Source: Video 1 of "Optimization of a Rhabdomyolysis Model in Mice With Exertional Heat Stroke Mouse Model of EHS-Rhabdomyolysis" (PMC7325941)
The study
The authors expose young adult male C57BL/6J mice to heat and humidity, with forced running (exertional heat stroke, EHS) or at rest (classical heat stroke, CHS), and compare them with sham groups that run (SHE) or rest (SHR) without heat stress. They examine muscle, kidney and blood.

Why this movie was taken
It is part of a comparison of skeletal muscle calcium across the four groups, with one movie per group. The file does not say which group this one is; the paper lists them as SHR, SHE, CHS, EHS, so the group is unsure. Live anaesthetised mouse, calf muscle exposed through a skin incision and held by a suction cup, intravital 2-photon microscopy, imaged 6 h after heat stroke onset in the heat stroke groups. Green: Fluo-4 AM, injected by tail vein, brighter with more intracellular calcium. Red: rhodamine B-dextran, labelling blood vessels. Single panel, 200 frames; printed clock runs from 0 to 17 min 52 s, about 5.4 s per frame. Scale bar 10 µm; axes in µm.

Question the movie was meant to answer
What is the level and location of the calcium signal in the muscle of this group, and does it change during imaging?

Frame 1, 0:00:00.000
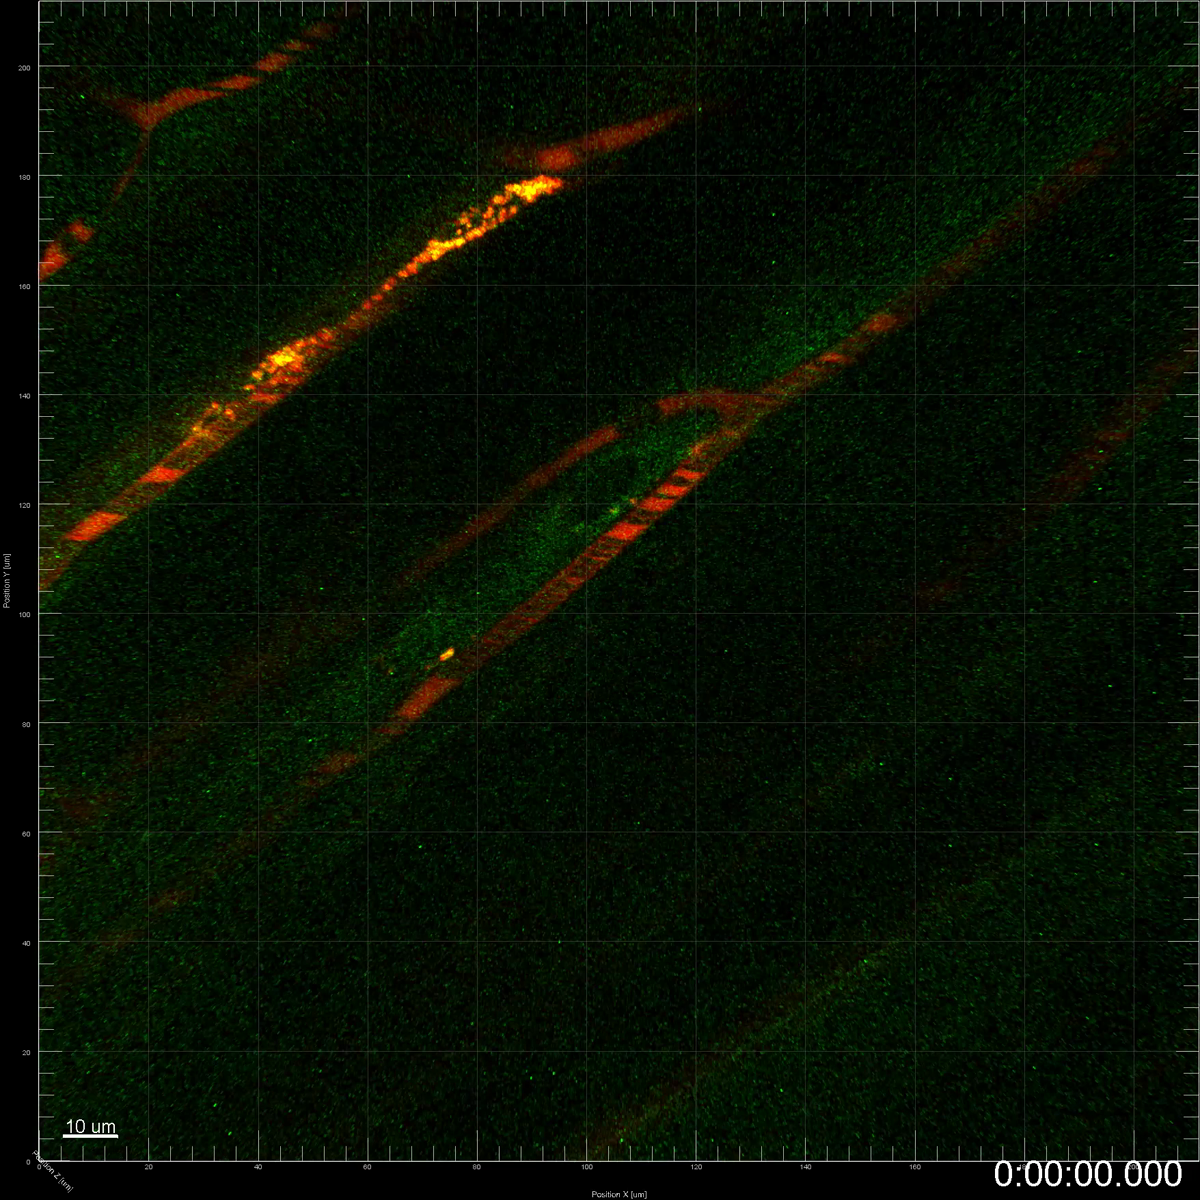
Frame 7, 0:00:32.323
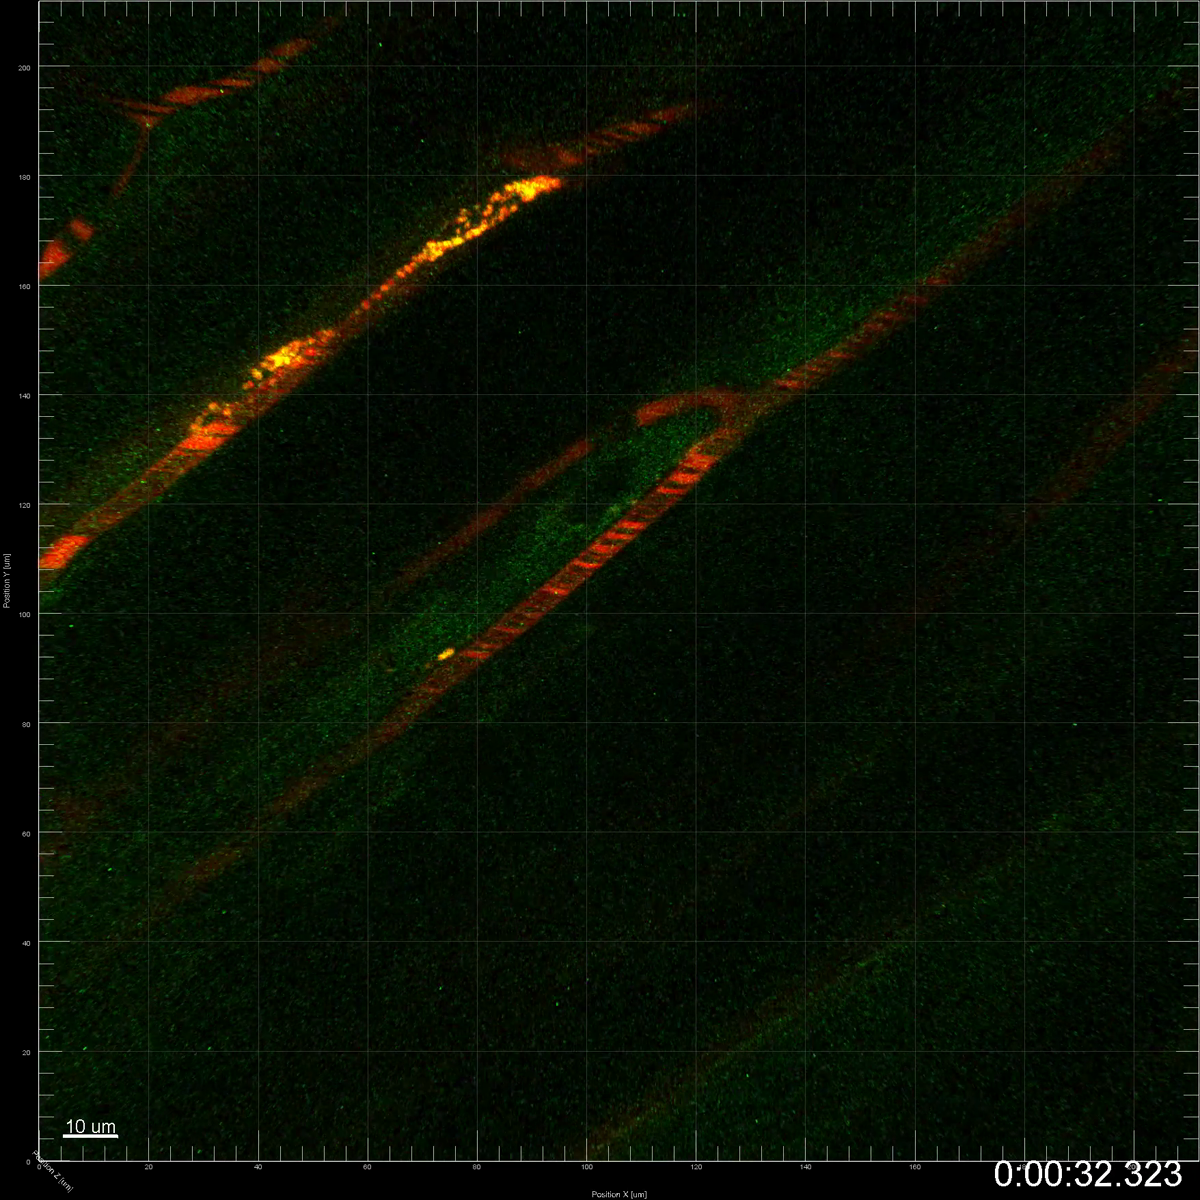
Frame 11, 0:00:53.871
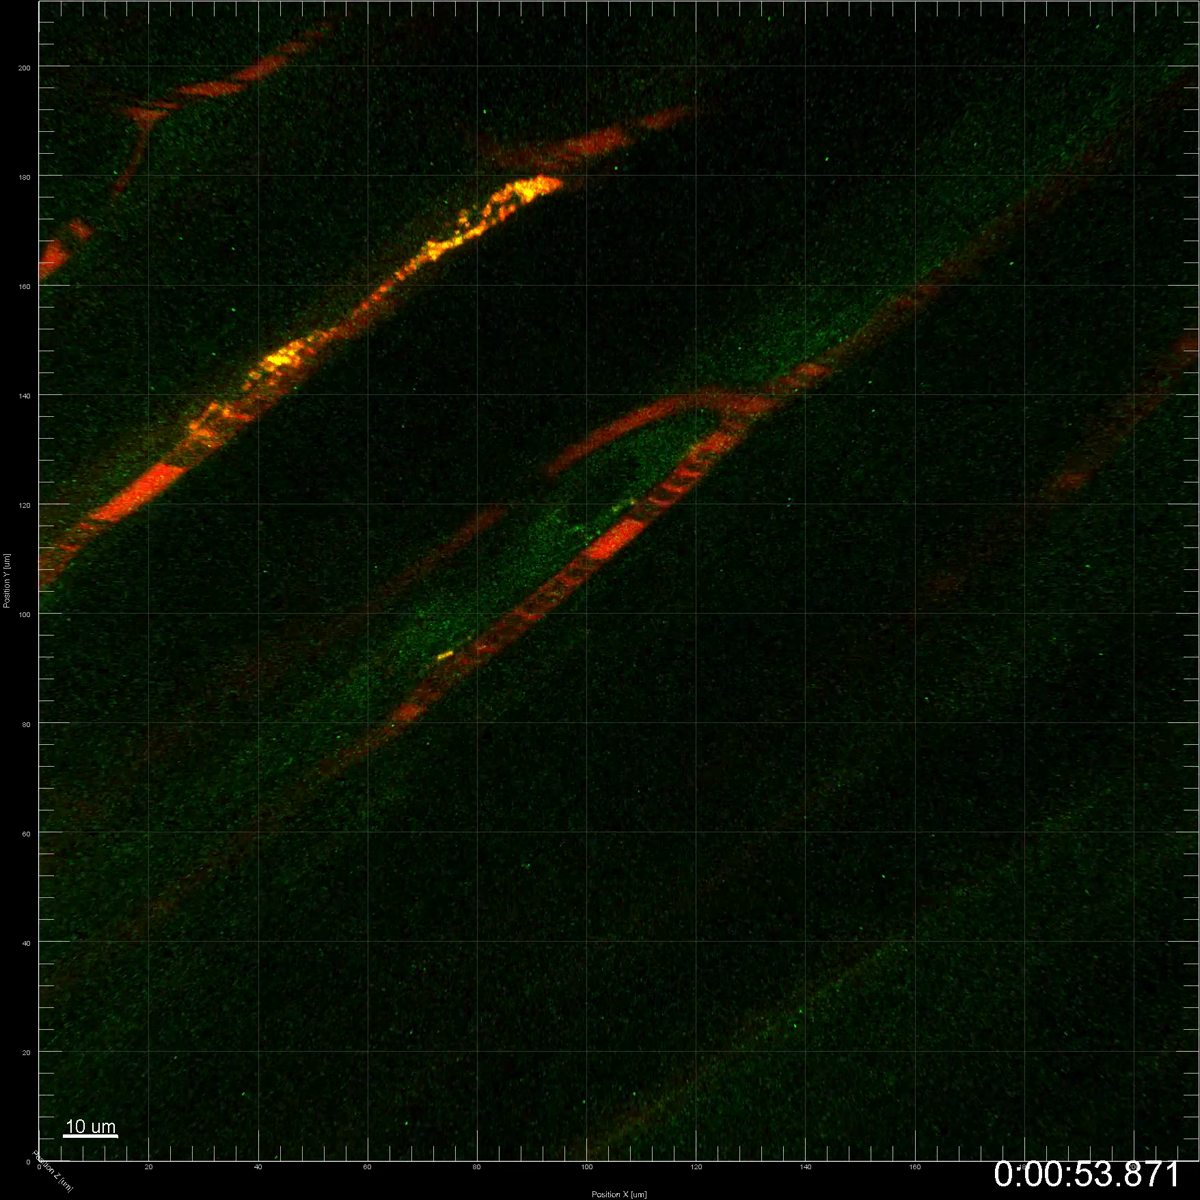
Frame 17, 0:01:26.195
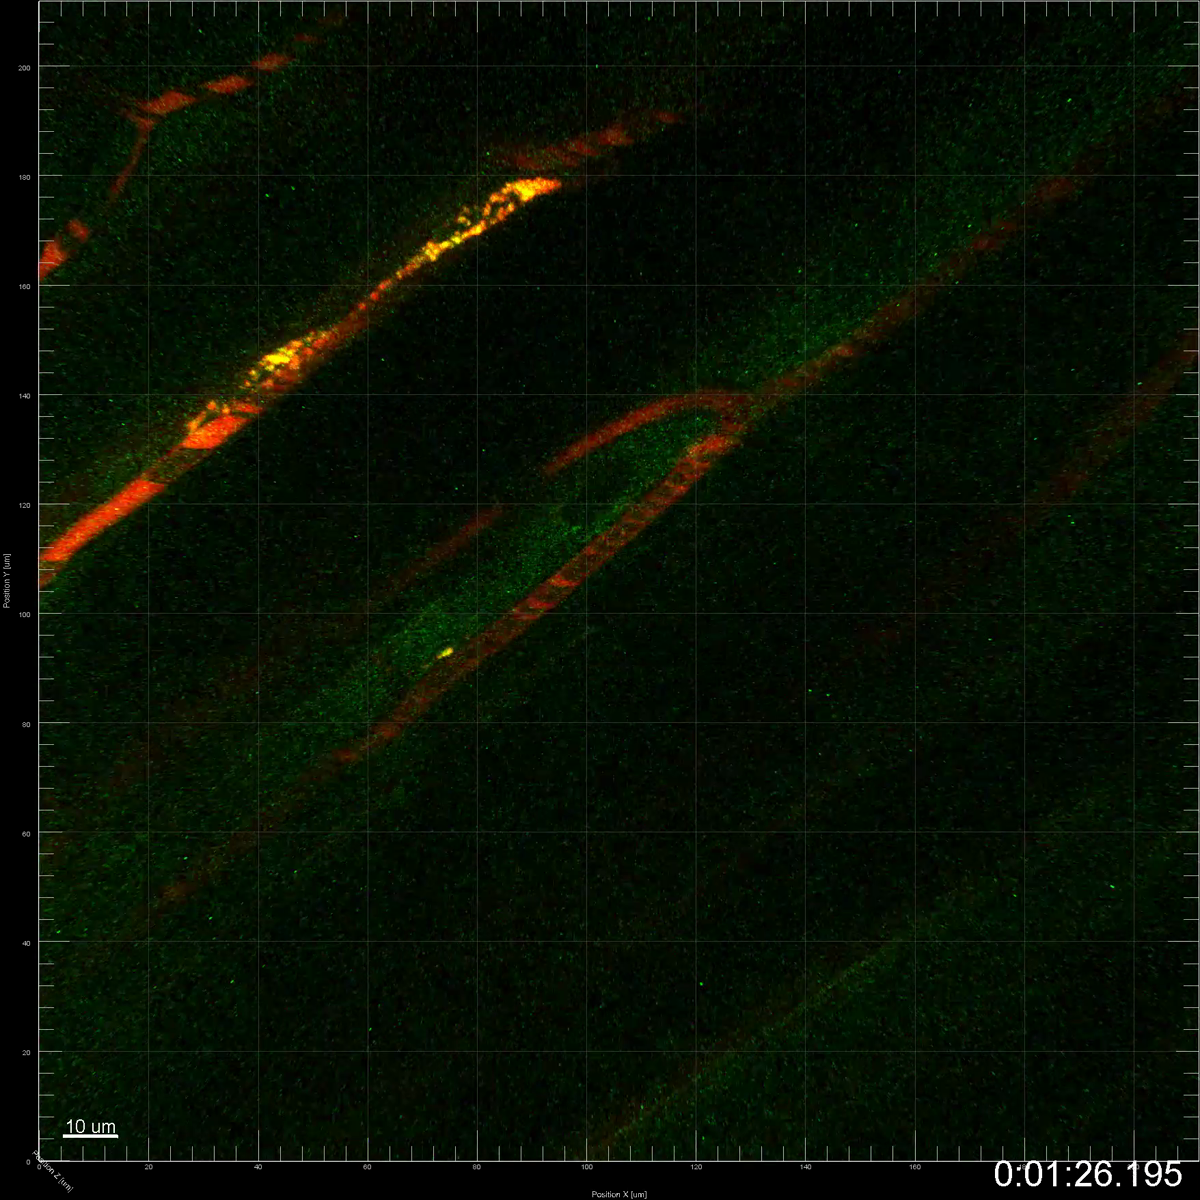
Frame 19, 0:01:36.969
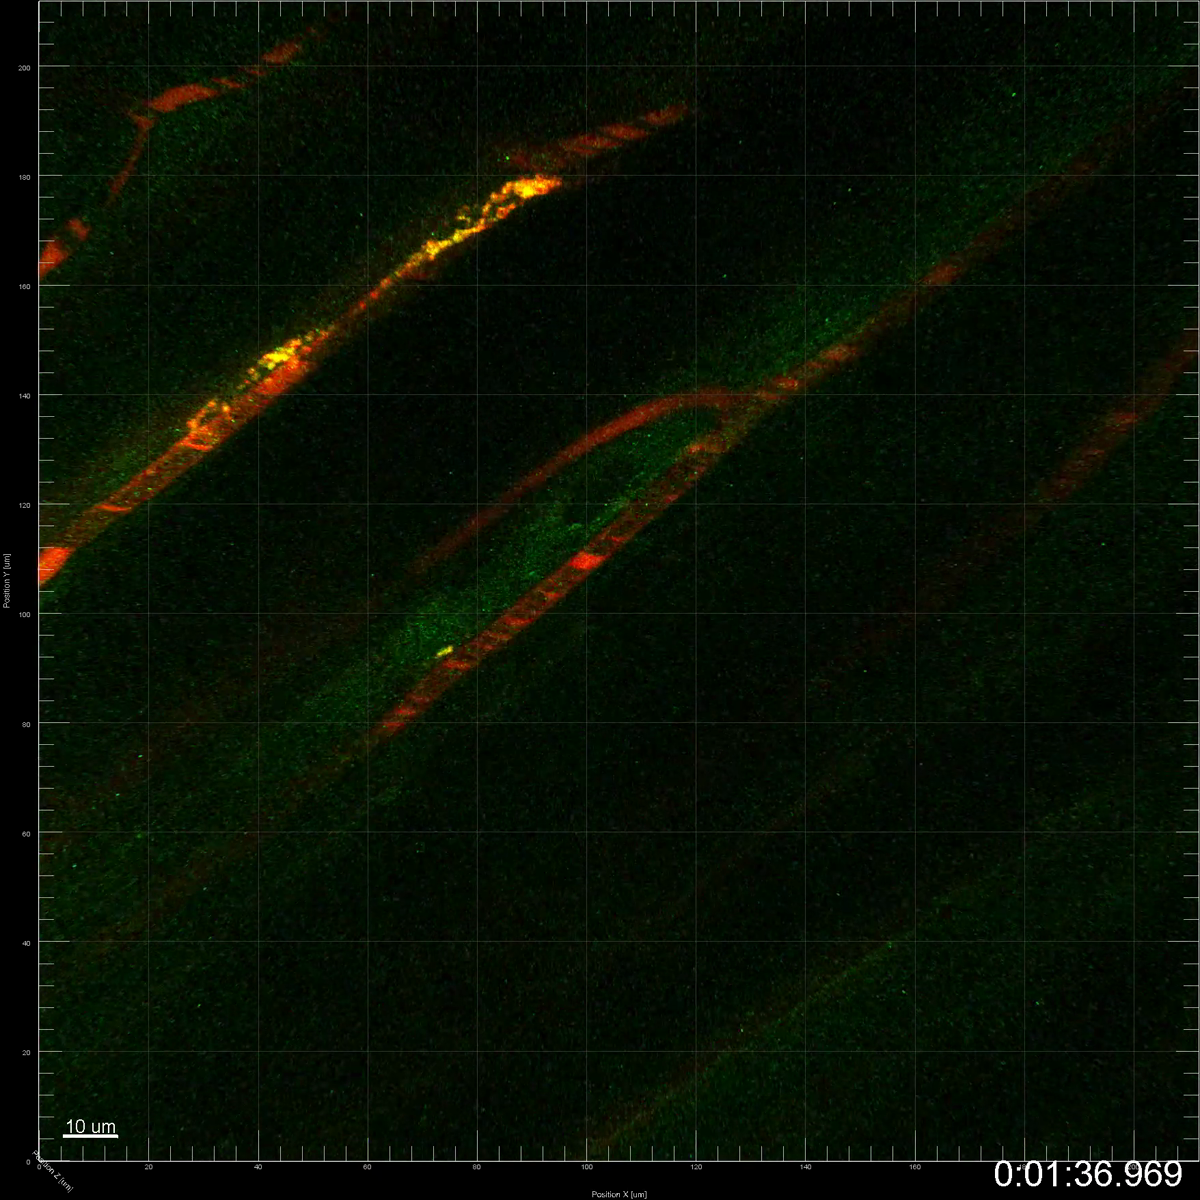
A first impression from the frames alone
The fibre signal may be perivascular mitochondria or trapped dye rather than cytosolic calcium. Frames: the haze is strongest in a strip pressed between two capillary arms. It spares a persistent dark oval about 10 µm long, and the notes report cross-striation in the stem strip. Established: Fluo-4 free in cytosol normally enters nuclei too, whereas mitochondria and their flavins are excluded from nuclei, are arranged in register with sarcomeres, and pool under the membrane beside capillaries and nuclei. Inference: if the oval is a fibre nucleus, a dark nucleus within a capillary-side pool looks more like mitochondrial autofluorescence or compartmentalised dye than cytosolic calcium. This matters because the study reads this channel as fibre calcium.

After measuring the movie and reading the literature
Muscle "calcium" haze spares a nucleus-like oval
In one live mouse calf muscle, the faint green "calcium" signal is strongest in a strip wedged between two capillaries and dims over one nucleus-shaped oval, a layout that fits the known crowding of mitochondria around capillaries and nuclei, but these movies cannot tell natural glow from trapped dye or true calcium signal.

What decides this cannot be tested here. Undyed muscle, nuclear and mitochondrial labels, or ionophore would show whether the green haze is cytosolic calcium, trapped dye or natural glow; none of the four movies has them. The one discriminator that could be checked, that a dim nucleus argues against cytosolic dye, was weakened.

The pattern itself is real in this single field. Five of the five brightest diffuse green spots lie at the capillary fork. Within the wedge, one smooth oval stays dimmer than its surround in 200 of 200 frames. It is about 15 by 6 µm and holds a little over half the surrounding signal, more at tighter thresholds. It looks like a nucleus, but whether of the fibre or of a vessel-wall or satellite cell is unlabelled and unknown. The haze is not red bleed-through, since the much redder lumen is less green.

Muscle mitochondria are known to gather around embedded capillaries and nuclei (PMC8554132). Green is raised on at least one side of 19 of 21 vessel segments in Video 1 and 24 of 24 in Video 2, but only 17 of 33 in Video 3, and 13 to 22% of tissue far from vessels is as bright. So the association is common, not universal, and focal plane may contribute. In Video 1 nine of 21 segments are raised on one side only, which fits particular fibres better than an optical halo. I infer that organelle-rich sarcoplasm shapes the haze; that does not identify what fluoresces.

Two of the reader's clues are not diagnostic. Single-band striation, 2.6 to 2.9 µm, occurs in four of four movies. And in Video 4, which matches the EHS panel, one nucleus-like oval stays at 0.58 to 0.63 of its ring in 10 of 10 time windows while the fibre forms bright bands. Video 4 is itself an imperfect control: its fibre contracts, some points dim, red rises too, and the oval's outline is unstable.

In Video 1 the pool rises about 40%, the stem 19% and the oval itself 21%; one dark fibre falls slightly and another rises 17%. Drift is present, so slow dye uptake, metabolism and focus creep remain open. No flicker was seen.

The paper's text passages and Figure 5 do not address this and show no measurement of green. Nearest known is PMC8554132; only the caution for this dataset is new. Verdict: observation confirmed, cause undetermined, interest low.

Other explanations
1. Mostly cytosolic Fluo-4, nucleus dim for other reasons: 30%. For: 1 of 1 measured oval in the strongly labelled Video 4 is also dim. Against: free dye usually enters nuclei (established knowledge, not tested here); no fast change in Video 1, though a resting muscle need not show any.
2. Oval is the nucleus of a pericyte, endothelial or satellite cell: about 25% for the oval's identity, compatible with any fluorophore. For: it sits between two arms with a bright punctate rim; dye came by vein. Against: haze runs on into pool and stem. Not decidable without a nuclear or membrane label.
3. Oval is a fold, lipid droplet or out-of-plane gap: about 10%. Against: same place in 200 of 200 frames, but an unlabelled static object would also persist.
4. Red bleed-through or display clipping explains the haze: under 5% (zero-green pixels in the oval 0.03%).
5. Late brightening: focus creep, slow dye uptake or metabolic change; not separable.

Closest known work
PMC8554132 (opened at keywords), nearest: review stating that peripheral mitochondria in muscle are paravascular or paranuclear, around embedded capillaries and flanking nuclei, mainly in oxidative fibres. Same: the location. Different: it is not about Fluo-4 or heat stroke. Left as new: only the caution that the same layout appears in this study's calcium channel.
PMC1305268 and PMC8366751 (in vivo two-photon muscle NADH imaging, cited by that review): tried, not in the open collection; known to me here only by title.
Opened at keywords without a relevant passage: PMC11727817 (Fluo-4 AM in brain slices), PMC10165447 (muscle fibre calcium protocol), PMC8624975 (calcium simulation), PMC8277899 (RyR1 inhibitor and heat stroke).

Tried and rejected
Striation as a mitochondrial sign: rejected, present in 4 of 4 movies. Dim oval as proof against cytosolic dye: weakened by Video 4. Bleed-through: rejected. Vessel association as universal: narrowed, fails in 16 of 33 Video 3 segments. Calcium flicker: none seen in Video 1; Video 4 traces show large changes but with contraction and rising red. Oval segmentations in checks leaked, except a check's late one at threshold 30 (15.5 x 6.1 µm); a region meant for the granules missed them; transverse FFT peaks often sat at the band limit. None of the failed ones are used.

